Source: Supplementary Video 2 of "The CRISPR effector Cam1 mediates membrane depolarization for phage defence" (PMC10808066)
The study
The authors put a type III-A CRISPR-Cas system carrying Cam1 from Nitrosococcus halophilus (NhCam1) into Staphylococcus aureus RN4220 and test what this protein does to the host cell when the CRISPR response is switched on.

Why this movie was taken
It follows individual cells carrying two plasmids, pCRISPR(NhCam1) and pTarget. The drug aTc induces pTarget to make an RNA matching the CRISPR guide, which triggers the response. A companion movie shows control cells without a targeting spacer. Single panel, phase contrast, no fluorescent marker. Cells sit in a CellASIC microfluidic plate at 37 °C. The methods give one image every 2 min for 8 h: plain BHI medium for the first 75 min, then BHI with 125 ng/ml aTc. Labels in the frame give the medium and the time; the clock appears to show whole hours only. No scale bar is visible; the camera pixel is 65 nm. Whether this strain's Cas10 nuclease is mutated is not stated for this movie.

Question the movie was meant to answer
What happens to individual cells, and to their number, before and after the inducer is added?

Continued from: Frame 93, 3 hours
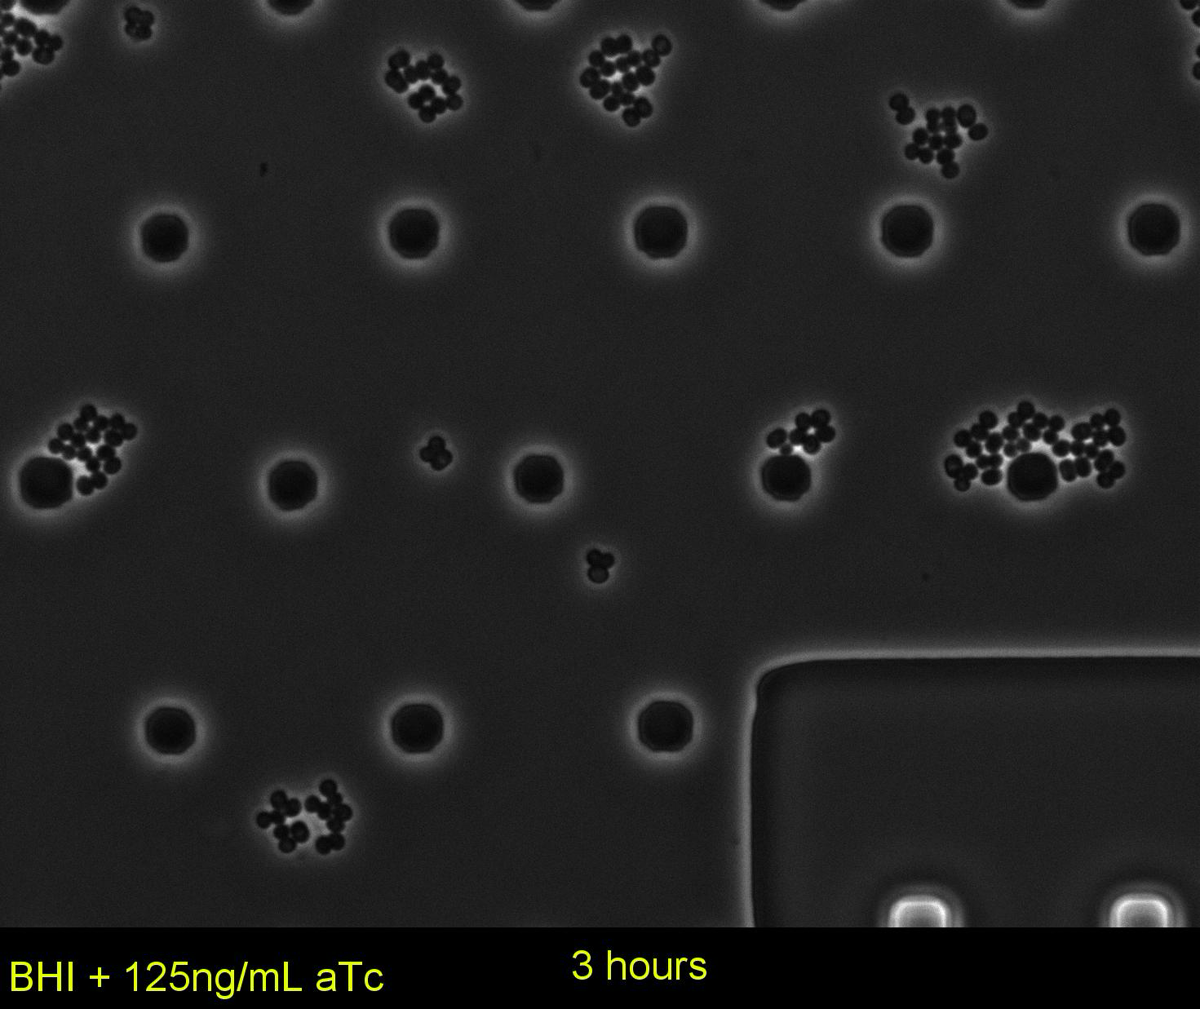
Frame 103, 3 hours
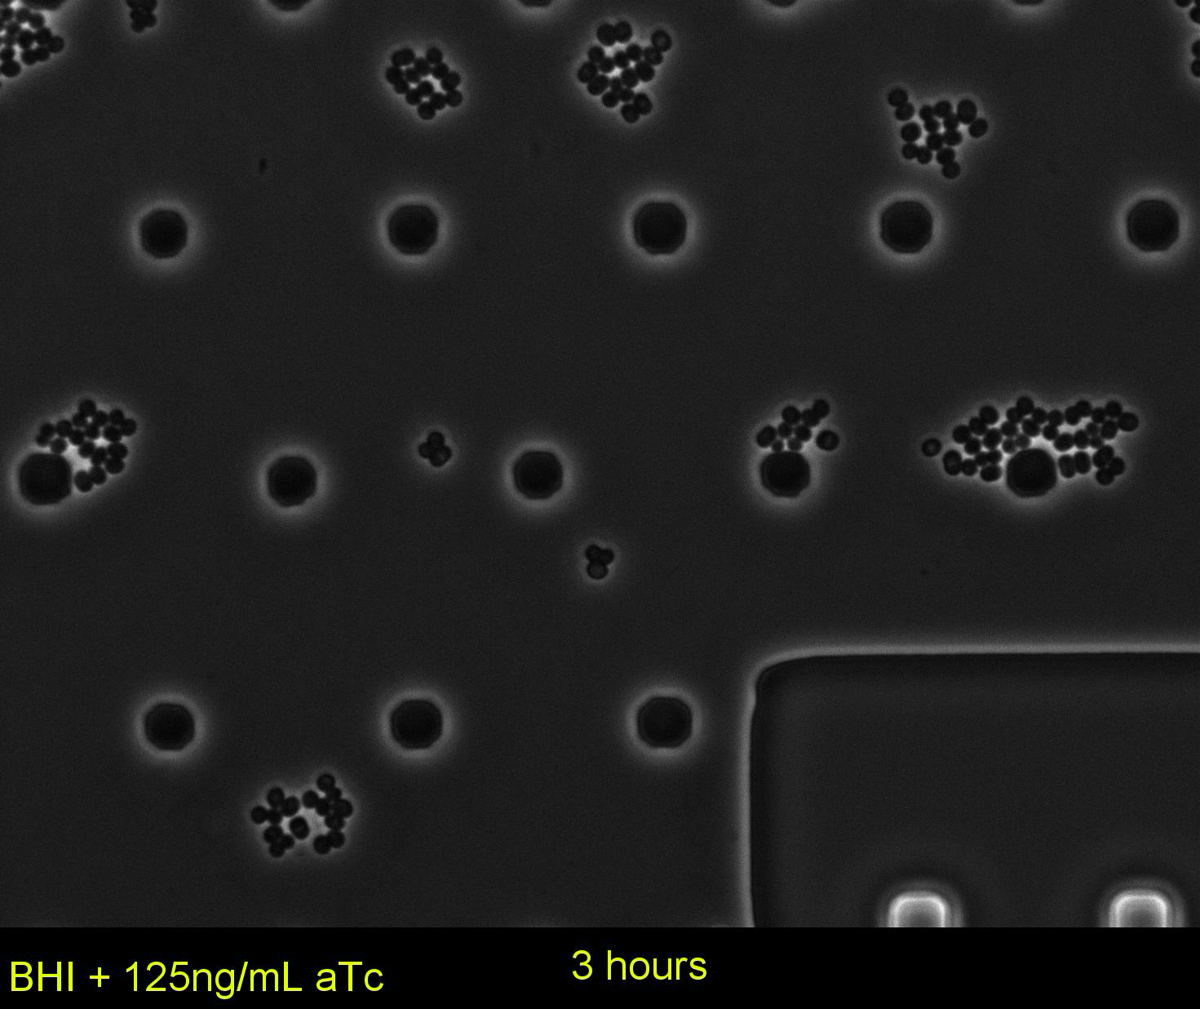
Net growth is slight about two hours after the inducer switch, while cells already present are losing their attachments to one another. One coccus leaves the crowded colony and another swings away from the central-pillar group; the edge-pillar cluster also spreads, two cocci move outward from a free cluster, and the small knot opens. Autolysins probably weakened the wall links between sisters beforehand. Each move is abrupt, but they are spread over the last ten minutes or so rather than coming at one moment. Separate wall links giving way, some as cells begin to divide, therefore fit better than a single disturbance of flow or pressure, though flow may carry loosened cells.

The clusters gain at most a few cells, and the former pair, now three, and the other trio do not divide. That fits Cam1 slowing more of the population, but 20 minutes is shorter than even a normal S. aureus cell cycle, so it does not establish arrest. The pale centres of the displaced cocci probably reflect size, height or focus, since their dark rims persist; no cell becomes a clear ghost, so lysis is still not evident.

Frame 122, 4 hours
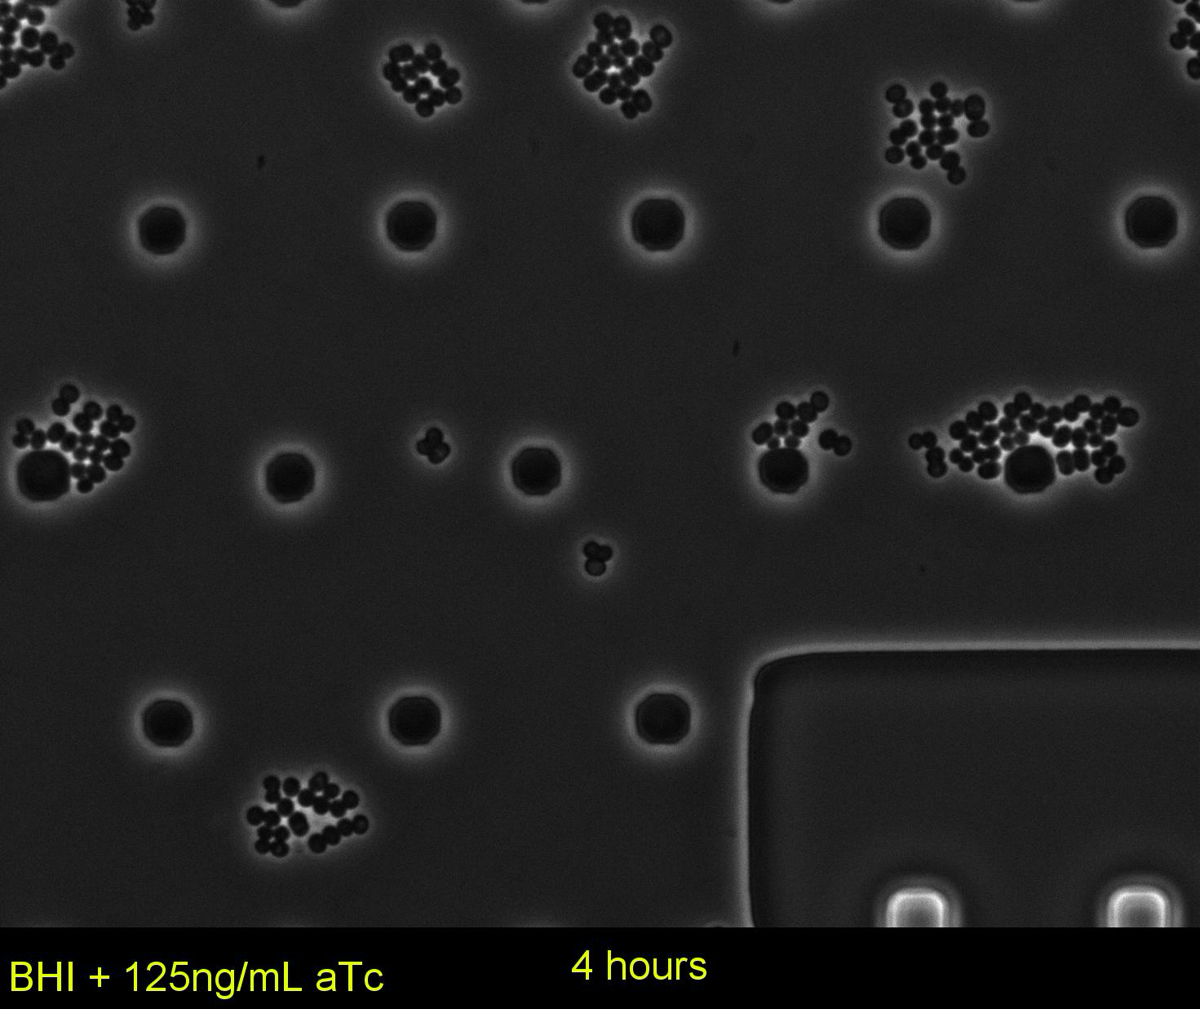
Some cells are still completing division roughly 2 h 45 min after the inducer switch, but much of the population adds few or no cells, so growth is slow and uneven rather than uniformly stopped. The coccus displaced beside the central pillar soon becomes a pair, and the one that left the crowded colony also splits, with neighbours swinging out beside it. Their pale centres were therefore a feature of large cells about to divide, not early lysis. The edge-pillar group gains several cells. The group below the pillars grows from about seventeen to about twenty-four: divisions early in the interval close the gap between its two arcs, and others follow near the end.

By contrast, the two smallest groups in open medium do not divide over about 40 minutes, one free cluster stays at about fourteen cells, and another gains only a few. A few cocci remain broad and unsplit, one in the free cluster above the pillars visibly larger, so growth there may be outpacing division. Cam1 activation at different times could explain this, as could ordinary slow growth. No cell becomes a ghost.

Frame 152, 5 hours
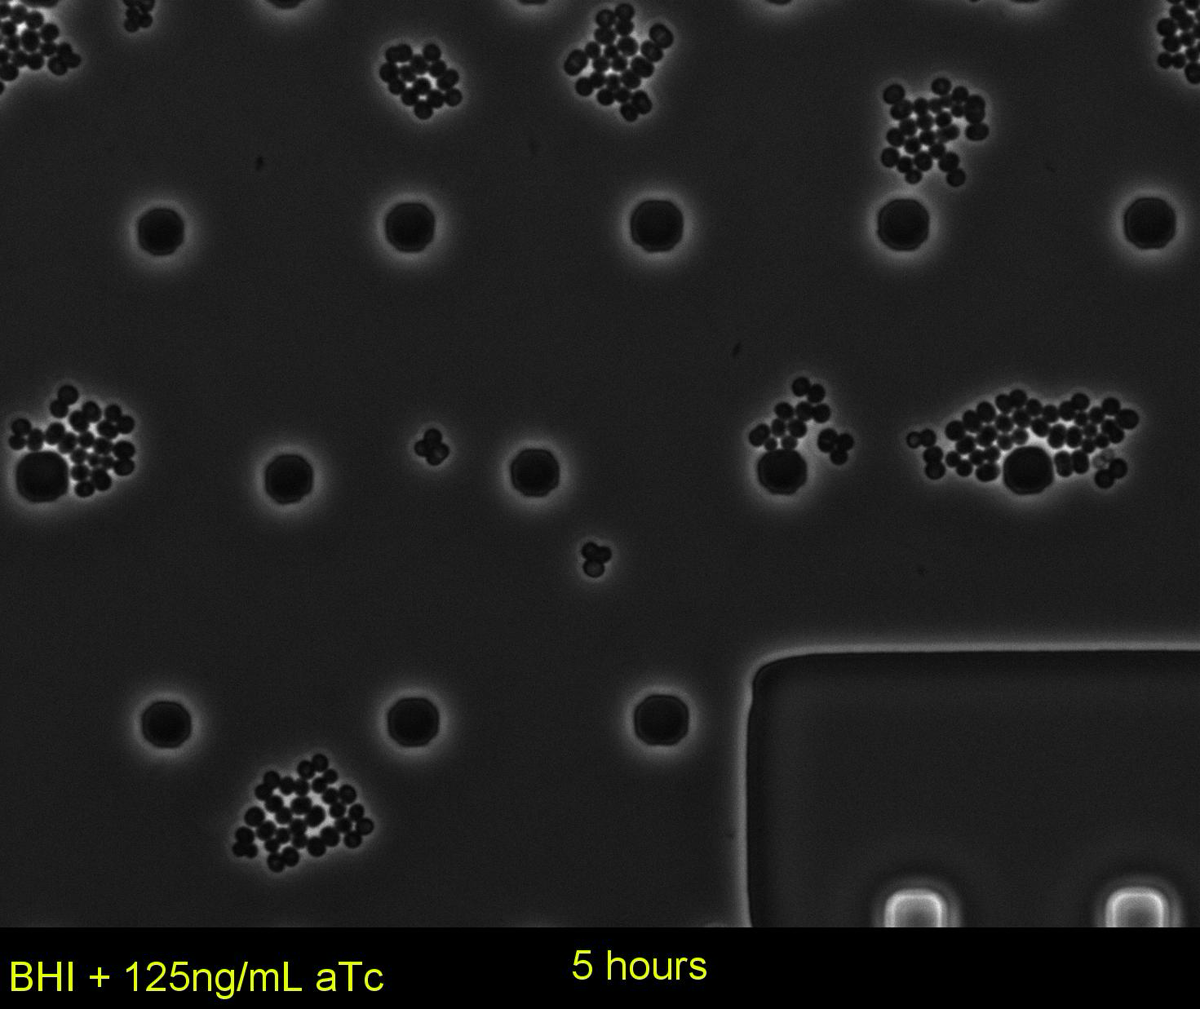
Growth has become sharply uneven nearly four hours after the inducer switch, and two neighbouring cells now lyse. At the outer edge of the crowded colony, one compact phase-dark coccus turns into a pale, grainy remnant about three and a half hours after inducer, and the coccus touching it does the same within two minutes. Both lose their dense cytoplasm while the cells against them stay dark. They are probably sisters, which would share the same plasmids, messenger and wall defects; that could explain the near-simultaneous failure. Activated Cam1 could have led to this by compromising the membrane, but one local event could also be ordinary autolysis. A pale-centred coccus at the colony's other end keeps a dark rim, so its state is unclear.

The group below the pillars still gains roughly a third more cells, mostly in the first half, and the cocci beside the central pillar divide too. In contrast, the two smallest groups add none in about an hour. Two free clusters barely increase, and one contains swollen, unsplit cocci, so cell enlargement is probably outlasting division. The whole field grows by only about 15 percent in this hour, while the companion cells without a targeting spacer nearly double. Messenger levels may differ between cells, but some lagged before induction.

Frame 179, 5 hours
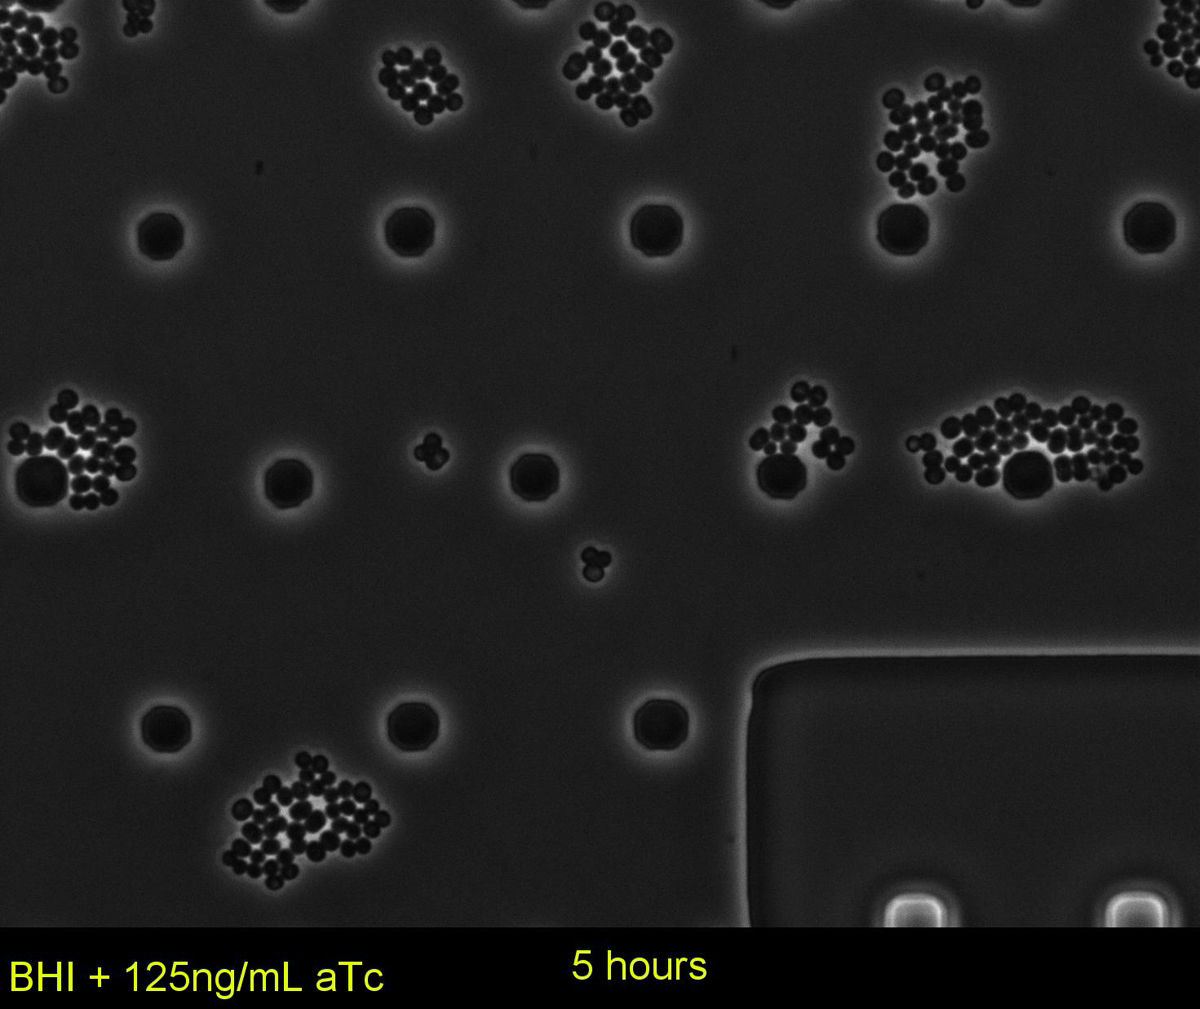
Only part of the population is still dividing about 3 h 50 min to 4 h 40 min after inducer, while other cells have effectively stopped increasing. The group below the pillars gains roughly a third more cells, spreading at both ends, the free cluster nearest a pillar gains several, and the edge-pillar group adds a few. The two smallest groups show no clear division, and two free clusters remain nearly constant, with some broad, unsplit cocci. Cell-to-cell differences in target RNA or messenger could produce this split, but so could loss or mutation of a plasmid in the growing lineages.

The two lysed cocci in the crowded colony persist as pale remnants while their neighbours divide and shift around them, so lysis has not spread. The lower coccus of the former pair has become paler inside with a dark rim, and so has one coccus of the neighbouring trio. In both, the centre has been lightening slowly since early in the movie rather than changing now. Large cocci elsewhere look like this before they split, so size or height explains it at least as well as loss of cytoplasm. If Cam1 is restraining these cells, the effect looks more like arrest than widespread lysis.

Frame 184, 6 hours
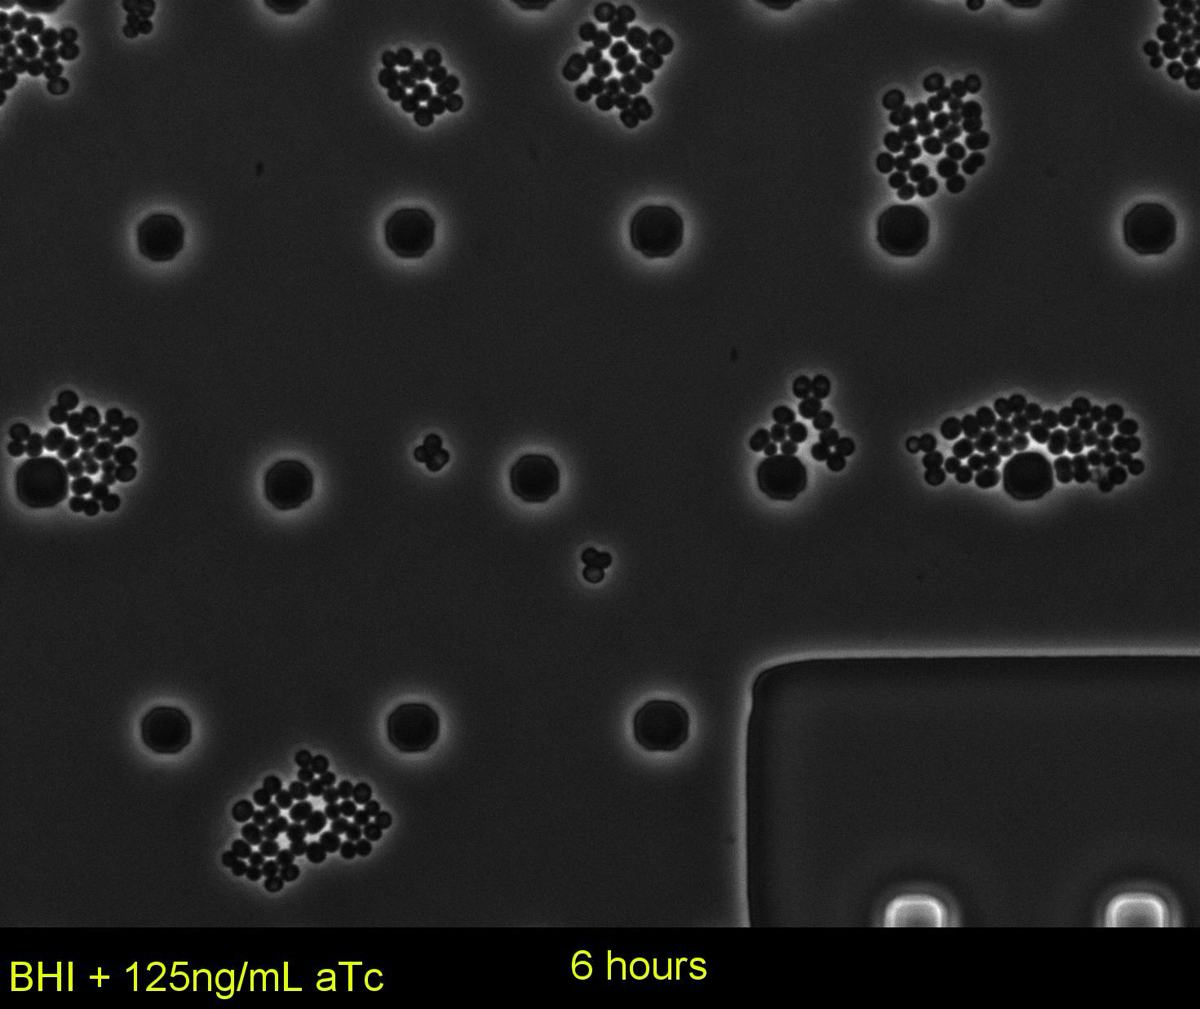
Little net growth occurs over these roughly ten minutes, nearly five hours after inducer, but a few cells still complete division or break old wall links. In the free cluster nearest a pillar, a coccus on the outer flank splits late in the interval. In the central-pillar group, the outermost pair suddenly swings outward with little or no gain in cell number, which fits a wall link giving way. The edge-pillar group also loosens slightly. The two smallest groups and most other clusters hold steady, but this interval is too short to tell arrest from slow cycling.

The lower coccus of the former pair keeps its pale interior and dark rim while its attached neighbours stay dark. The slow, steady lightening makes a passing focus change unlikely, but a swollen or raised cell would also look this way. It may be losing cytoplasmic density without bursting; membrane damage by Cam1 is one possible cause, not shown here. The two earlier lysed remnants persist, and no new ghost appears.

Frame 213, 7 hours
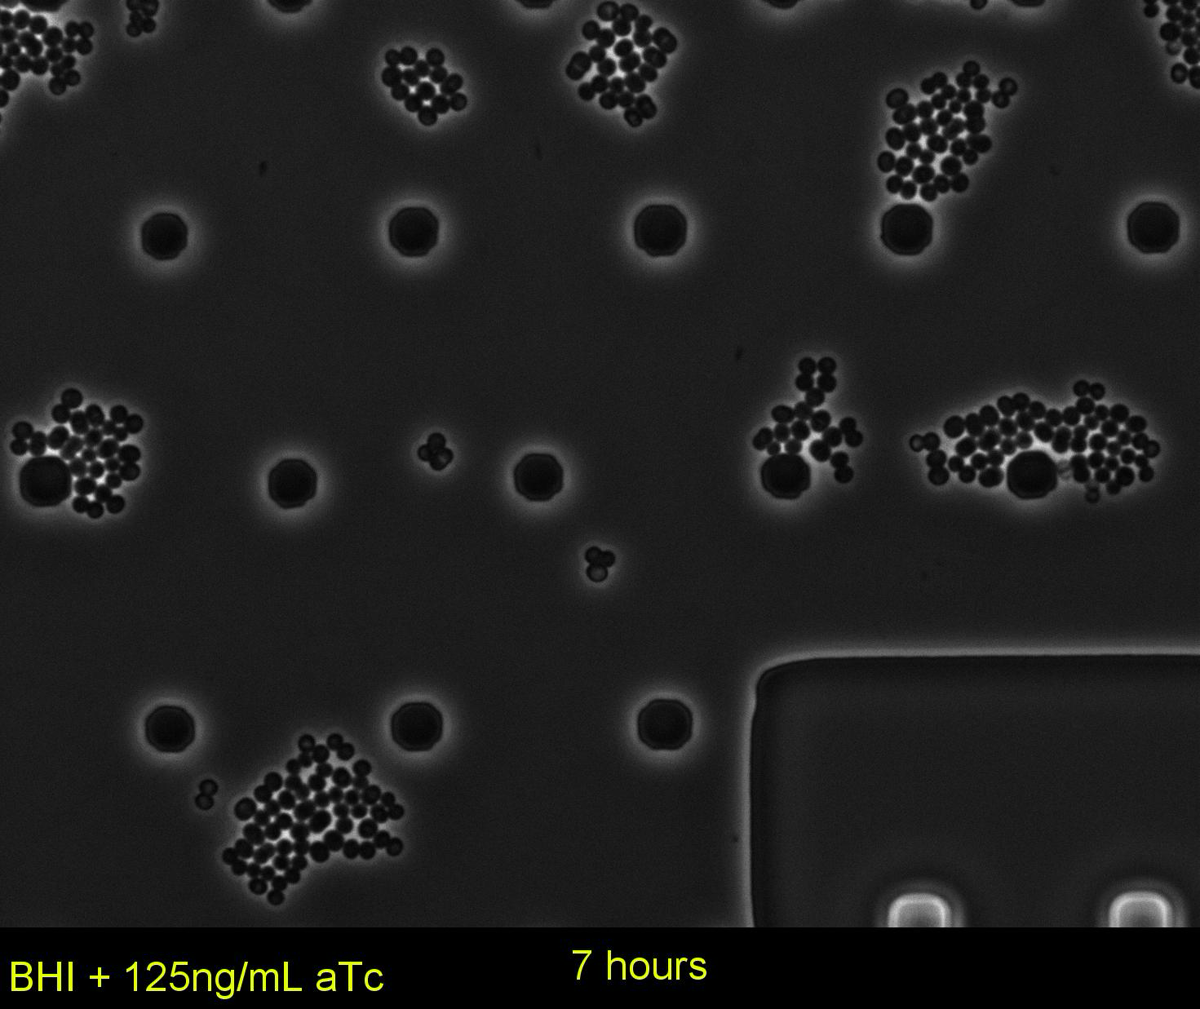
Division now continues in only some lineages, nearly six hours after inducer, while other cells have long held their number and a few more lyse. In nearly an hour the group below the pillars gains roughly a third more cocci, spread through the interval. The central-pillar group's outer pair becomes a square of four as both sisters split, and the crowded colony adds a few. Both smallest groups, two free clusters and the edge-pillar group, which was growing earlier, stay nearly constant without emptying. That fits sustained arrest with the envelope mostly intact, probably because Cam1 impairs the membrane more often than it bursts cells. Dividing lineages may make too little messenger or have lost a functional plasmid; the movie cannot distinguish these.

Beside the crowded pillar, a swollen, two-lobed coccus that had stayed unseparated for hours loses its cytoplasm within two minutes, about five hours after inducer. Its pale shell keeps a transverse band, probably the septum, so it lysed part-way through division. About half an hour later a coccus in the group at the edge of the field also turns pale abruptly. Meanwhile the older pair of remnants is squeezed out to the crowded colony's margin.

The free pair that appears beside the lower group probably comes from it: that group's outermost coccus splits, and two minutes later the daughters are gone and the pair is there. The pale coccus of the former pair goes on lightening slowly.

